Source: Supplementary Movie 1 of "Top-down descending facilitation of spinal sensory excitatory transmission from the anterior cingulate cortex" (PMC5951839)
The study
The authors ask whether the anterior cingulate cortex (ACC), a cortical area involved in pain, influences sensory signalling in the spinal dorsal horn of rodents, using recordings, imaging, tracing and behaviour.

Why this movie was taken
It is part of the in vivo two-photon imaging of dorsal horn neurons in anaesthetised adult mice. Neurons carry the calcium indicator GCaMP6s (AAV, synapsin promoter; brighter when calcium rises), imaged through a spinal window 25-70 µm deep (laminae I-IIo). Intensity is shown in pseudo-colour; no colour scale is given, but blue is presumably low. Both panels show responses to pinching the hindpaw with forceps: left ("pre stimuli"), basal condition; right ("post stimuli"), after electrical stimulation of the opposite ACC (100 Hz, 100 µA, 300 ms; second pinch about 2 min later). The labels seem to refer to ACC stimulation, not the pinch. Acquisition was 3.5-5 s per frame; no clock or scale bar is visible, and the pinch time is not marked.

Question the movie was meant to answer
How do calcium signals in dorsal horn neurons during a pinch compare before and after ACC stimulation?

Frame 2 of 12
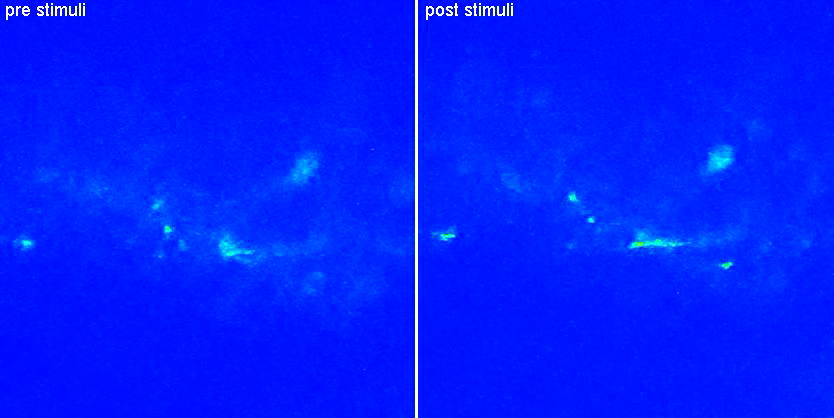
The superficial dorsal horn (laminae I-IIo) is the first central relay for pain: nociceptor terminals from the hindpaw release glutamate onto local excitatory and inhibitory interneurons and a few projection neurons, which shape what reaches the brain. Descending pathways adjust the gain of this relay. A pinch should depolarise these neurons, opening voltage-gated calcium channels and NMDA receptors, and GCaMP6s reports the resulting calcium rise, with slow decay that blends spikes over seconds. The experiment asks whether prior activation of the ACC, the opposite end of the pain system, changes how strongly the same neurons answer.

For now the network looks mostly quiet in both conditions. Only a few elements stand out: a rounded, probable cell body, a few small spots that may be neurites or small cells, and an elongated element, probably a dendrite or axon bundle. The same arrangement recurs in both panels, so much the same neurons are being compared. After ACC stimulation the elongated element and some spots are somewhat brighter, which could mean raised resting calcium, but a slight change in focal plane would do the same, since their shapes also differ. Steady indicator expression may account for much of this signal, and nothing yet identifies a pinch response.

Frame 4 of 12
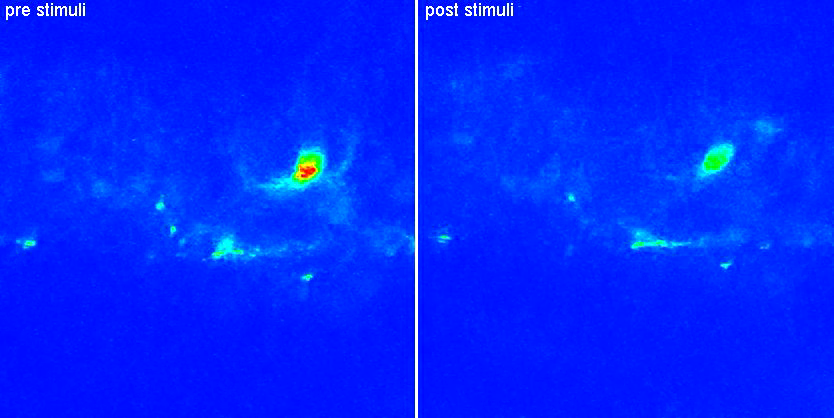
The rounded cell is now responding, very likely to the pinch. Both trials still rested at frame 3, so its calcium rose within a single 3.5-5 s frame: its displayed signal climbs about fivefold in the basal condition and roughly two and a half-fold after ACC stimulation. Nociceptor input has probably driven it to fire repeatedly, with calcium entering through voltage-gated channels and NMDA receptors and GCaMP6s summing the spikes. In the basal trial, faint processes beside the cell and diffuse patches along the layer also brighten, probably its own dendrites and surrounding neuropil. After ACC stimulation, a faint body beside the main neuron, already just visible at rest there, begins to brighten.

The strong rise is selective: the elongated element gains only about a third in the basal trial and less after ACC stimulation, so it is weakly driven or mostly resting fluorescence. After ACC stimulation the thin element and spots dimmed at frame 3 while the soma did not, so the tissue probably shifted just before the response. A compact spot below the elongated element, earlier sharp only after ACC stimulation, now appears in the basal panel too, favouring a focal shift for that earlier difference.

So far this neuron shows no enhancement after ACC stimulation, but pinch timing and force may differ between trials, and neither peak is established.

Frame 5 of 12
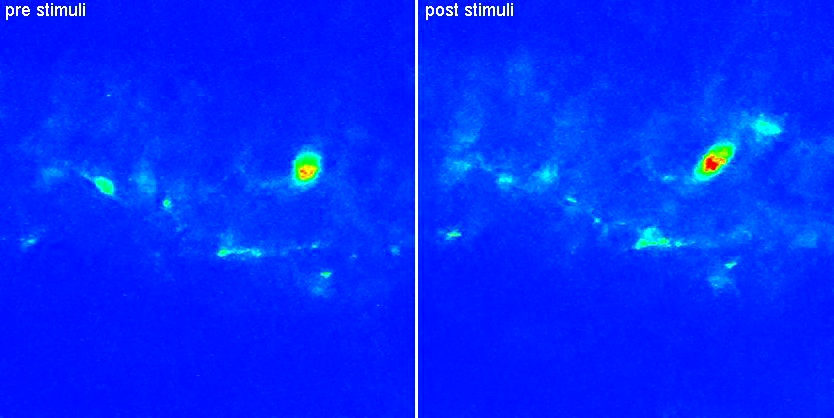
The main neuron's calcium has now climbed steeply after ACC stimulation, to about the level it reached in the basal trial, where it has begun to ease. The weaker post-ACC response in the last note therefore partly reflected timing: the rise began by the previous frame in both trials but peaks one frame later here, perhaps because the pinches began at different moments. Parts of the soma reach the top of the display scale at each peak, so equal peaks could hide a difference. In the basal cell, firing has probably slowed enough for calcium extrusion and buffering to overtake entry.

The response is also spreading in both trials. After ACC stimulation the neighbour beside the main neuron brightens to more than four times its resting level, and diffuse patches light up across the layer, more strongly than the basal patches did; far-side patches appear faintly too. The basal trial lacks a clear neighbour, but one of its patches is still brightening, and a spindle-shaped element, probably a neuron with tapering processes, stands out on the far side of the field. Small landmarks shift in the basal panel, so pinch-evoked movement may have helped bring it into focus. Broader, stronger activation after ACC stimulation would fit descending facilitation, but the neighbour was already faintly visible there at rest, so that trial's focal plane may simply include more of it. One pair of trials cannot separate these from pinch force.

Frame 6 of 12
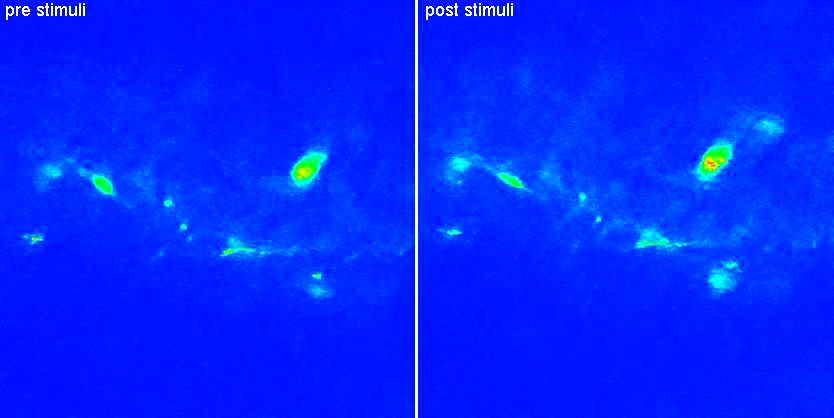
The main neuron is past its peak in both trials. Its calcium is now falling after ACC stimulation too, with only specks of the highest signal left in the cell body. It has lost only about a quarter of its rise over one 3.5-5 s frame. Calcium leaves GCaMP-type indicators at about 1-5 per second at room temperature [PMC5138832], so slow indicator kinetics alone should not hold the signal this long; the cell is probably still firing at a lower rate, perhaps under a continuing pinch, or clearing calcium slowly.

The far-side cells now join in. The spindle-shaped element, only a faint rounded patch after ACC stimulation one frame ago, is distinct there and still rising in the basal trial, so its displayed signal is four to five times rest in both. A rounded companion beyond it emerges in both trials as well. Late activation is plausible, because the thin landmarks change much less, but nearby spots rearrange and the basal main cell changes outline, so focus may contribute.

After ACC stimulation, a rounded, probable cell body below the elongated element brightens strongly while its basal counterpart barely changes. The neighbour beside the main neuron loses about a third of its rise, and the diffuse patches in the upper field about half, so that part of the broad recruitment was brief, or was helped by tissue movement.

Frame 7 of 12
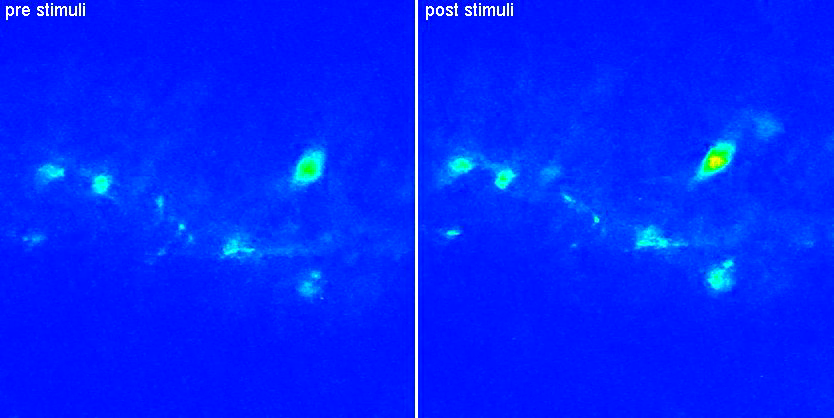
The main neuron keeps clearing its calcium in both trials, probably because its pinch-driven firing has waned while pumps and exchangers remove calcium. In the basal trial its hot core is gone and only a moderate signal remains. After ACC stimulation a small, strong core persists, but this cell now looks much as the basal cell did one frame ago, so the offset between trials could explain most of the difference without a longer response.

As it declines, the outer far-side cell still brightens in both trials, to about three times its resting signal in the basal trial and about five times after ACC stimulation. Calcium therefore rises later there than in the main neuron, perhaps through a relay of local excitatory interneurons. The spindle-shaped element beside it dims and becomes compact and rounded in both trials, while the elongated element blurs into a broader patch and nearby spots rearrange. A neuron cannot remodel its soma in 3.5-5 s, so the tissue has probably shifted in depth. That shift explains the changed outlines and may add to the brightening, but it does not readily explain the same late rise in both trials.

The probable cell below the elongated element is now distinct in the basal trial too, though still nearly twice as bright after ACC stimulation, while the main neuron's neighbour keeps fading. With the focus moving, the size of these differences cannot be assigned securely to firing.

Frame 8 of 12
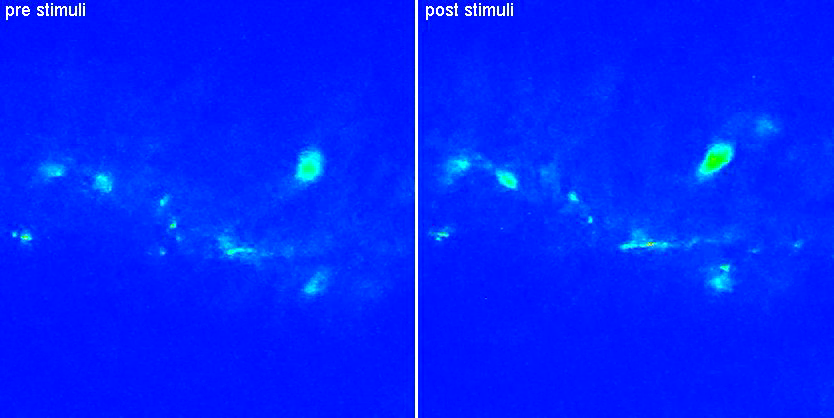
The main neuron continues to recover in both trials, as expected if pinch-driven firing has stopped or become sparse while pumps and exchangers remove calcium. After ACC stimulation its small, strong core has gone, leaving a moderate signal across the soma; the basal cell is dimmer still. The post-ACC cell again resembles the basal cell one frame earlier, so the roughly one-frame offset still accounts for most of the difference, and a longer response is not shown.

The rounded cells on the far side of the field dim in the basal trial. After ACC stimulation the outer one fades, while its companion, the former spindle, keeps much of its signal but changes outline. The elongated element sharpens back into a thin process with a tiny bright point. That probably reflects returning focus rather than new calcium entry, since its diffuse surround fades as the line appears. The probable cell below it loses some signal after ACC stimulation, narrowing its difference from the basal trial, though movement could contribute.

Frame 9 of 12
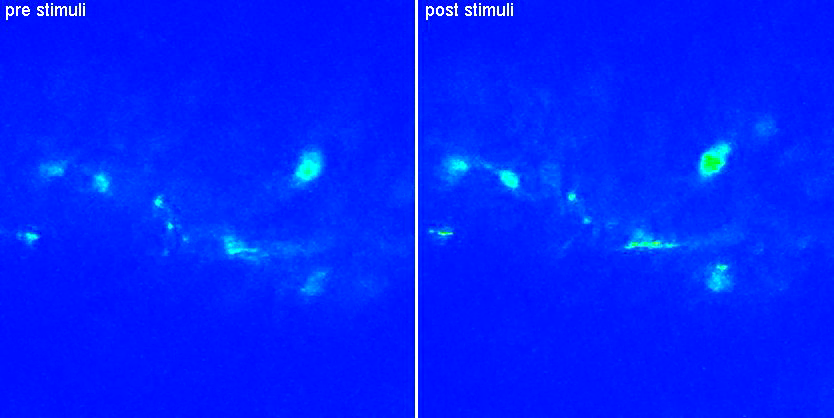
The main neuron is in the slower tail of its recovery: pumps and exchangers are probably still clearing calcium. GCaMP6s itself should release calcium within about a second, so a tail this long probably reflects calcium that stays raised, through slow clearance or sparse discharge. The basal soma dims only slightly, while after ACC stimulation the stronger signal shrinks to part of the soma. The post-ACC cell is still a little brighter than the basal cell was one frame earlier, so the offset explains most of the difference but perhaps not all of it. Sparse continuing discharge or a small focus difference could supply the rest.

The former spindle now loses its brighter centre after ACC stimulation, consistent with delayed calcium clearance, and the main neuron's neighbour has nearly faded. Against this decline, the elongated element brightens along its length and a small spot at the far edge sharpens into a short streak, only after ACC stimulation. Late calcium entry into neurites is possible, but two separate structures sharpening together fits tissue settling back into focus better.

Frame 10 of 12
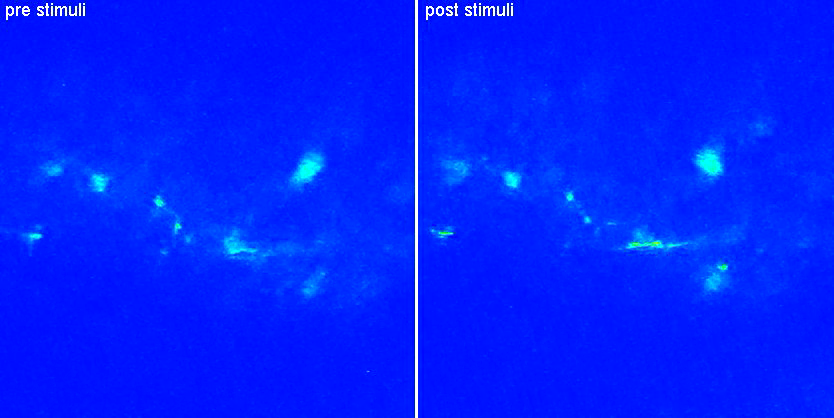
The main neuron has now nearly converged in the two trials. After ACC stimulation its remaining strong core disappears within one frame, leaving a moderate signal across the soma, while the basal cell dims only slightly. Calcium clearance is probably still outpacing any residual entry. The post-ACC cell is now no brighter than the basal cell was one frame earlier, so the small excess I noted last time did not persist, which weakens the case for continuing discharge. Its outline also changes, so a small focus shift may have hastened the apparent fall.

The former spindle and its outer companion also fade after ACC stimulation, whereas their basal counterparts barely change. The elongated element stays bright and sharp, and the compact spot beside the cell below it sharpens again, as it was before the pinch response. These features outlast the somatic decline and return to their early appearance, which favours resting fluorescence back in focus over late firing in neurites.

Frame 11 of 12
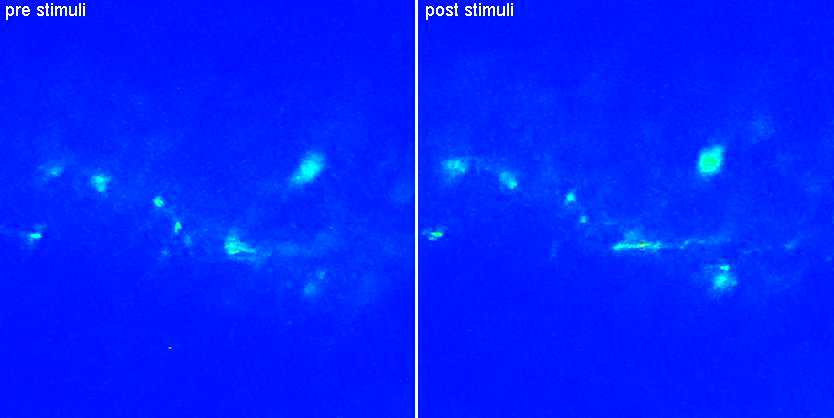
The basal network has almost settled. Its main neuron holds nearly the same moderate signal as in the last frame, so calcium entry and removal are probably close to balance, with resting GCaMP6s fluorescence and perhaps a slow tail making up what remains.

After ACC stimulation, the main neuron stops declining and regains a small, slightly stronger core. A little renewed firing could do this, but its outline also tightens, and other structures change shape or move by different amounts. The outer far-side cell becomes more compact, its companion elongates, and the thin process shows more of its length, with faint broken segments continuing beyond it. Breathing or slow tissue relaxation would explain these changes together better than new calcium entry in each structure. This strengthens my suspicion that focus exaggerated the main neuron's abrupt fall last time, so its near convergence with the basal trial is less secure than I suggested. No second network-wide response appears in either trial.

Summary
Nociceptor terminals from the hindpaw excite neurons of the superficial dorsal horn, whose firing admits calcium that GCaMP6s reports. Descending pathways can change the gain of this relay; in earlier tracing, ACC pyramidal cells sent axons directly to laminae I-III [PMC4060852], though this movie cannot show the route. Both trials rest through frame 3, with the main neuron faintly visible. By frame 4, within one 3.5-5 s frame, its displayed signal rises about fivefold in the basal trial and about two and a half-fold after ACC stimulation, very probably in response to the pinch. The post-ACC response peaks at frame 5, one frame after the basal one. Diffuse patches brighten in both trials, more strongly after ACC stimulation, when a neighbour also lights up. Far-side cells follow, peaking at frames 6-7 in both. The main neuron's calcium loses half its rise in roughly 2.5 frames (about 8-13 s), slower than GCaMP6s should impose, so firing probably wanes gradually or clearance is slow. By frame 11, about 32-45 s after frame 2, most of the response has gone. Thin elements and small spots mainly sharpen and blur as the tissue shifts, so they are poor evidence of firing.

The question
Partly. Both trials show a clear pinch response. The main neuron reaches about the same level in each, though parts of it touch the top of the display scale; aligned to its peak, its decline nearly overlaps, so the one-frame offset explains most of its later excess. The spindle-shaped cell peaks no higher after ACC stimulation. The outer far-side cell, the cell below the elongated element, the neighbour and the diffuse patches all peak higher. This direction fits facilitation. However, focus shifts, unmarked pinch timing, uncontrolled force and a fixed trial order remain. One pair of trials suggests modestly broader activation, not a stronger main neuron; it cannot establish ACC facilitation.

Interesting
First, the neighbour beside the main neuron responds conspicuously only after ACC stimulation (starting at frame 4, peaking at 5, nearly faded by 9). Descending input may have lifted a subthreshold neuron above threshold. But this body is already faintly visible at rest in that trial and hardly in the basal one, so the basal focal plane may have missed it. Confidence is low; repeated force-controlled pinches in alternating and sham trials, with volumetric imaging, would test it.

Second, the far-side cells peak after the main neuron in both trials, then fade over several frames while thin landmarks persist. In the paper's brushing movie, apparently of the same field, they stay dim in both panels. This favours a late, pinch-driven response, perhaps polysynaptic, over focus alone, although the planes may differ. Confidence is moderate; faster imaging with a static red fluorophore for motion correction, then local glutamate receptor block, would test it.

Third, at frame 11 the main neuron remains about one and a half times its resting level in both trials, and the former spindle about twice; both remain raised in the last frame. This could be after-discharge, slow calcium clearance or a changed focal plane. I am fairly sure of the residual signal, unsure of its cause. Longer recordings combined with cell-attached electrophysiology would show whether spikes persist.

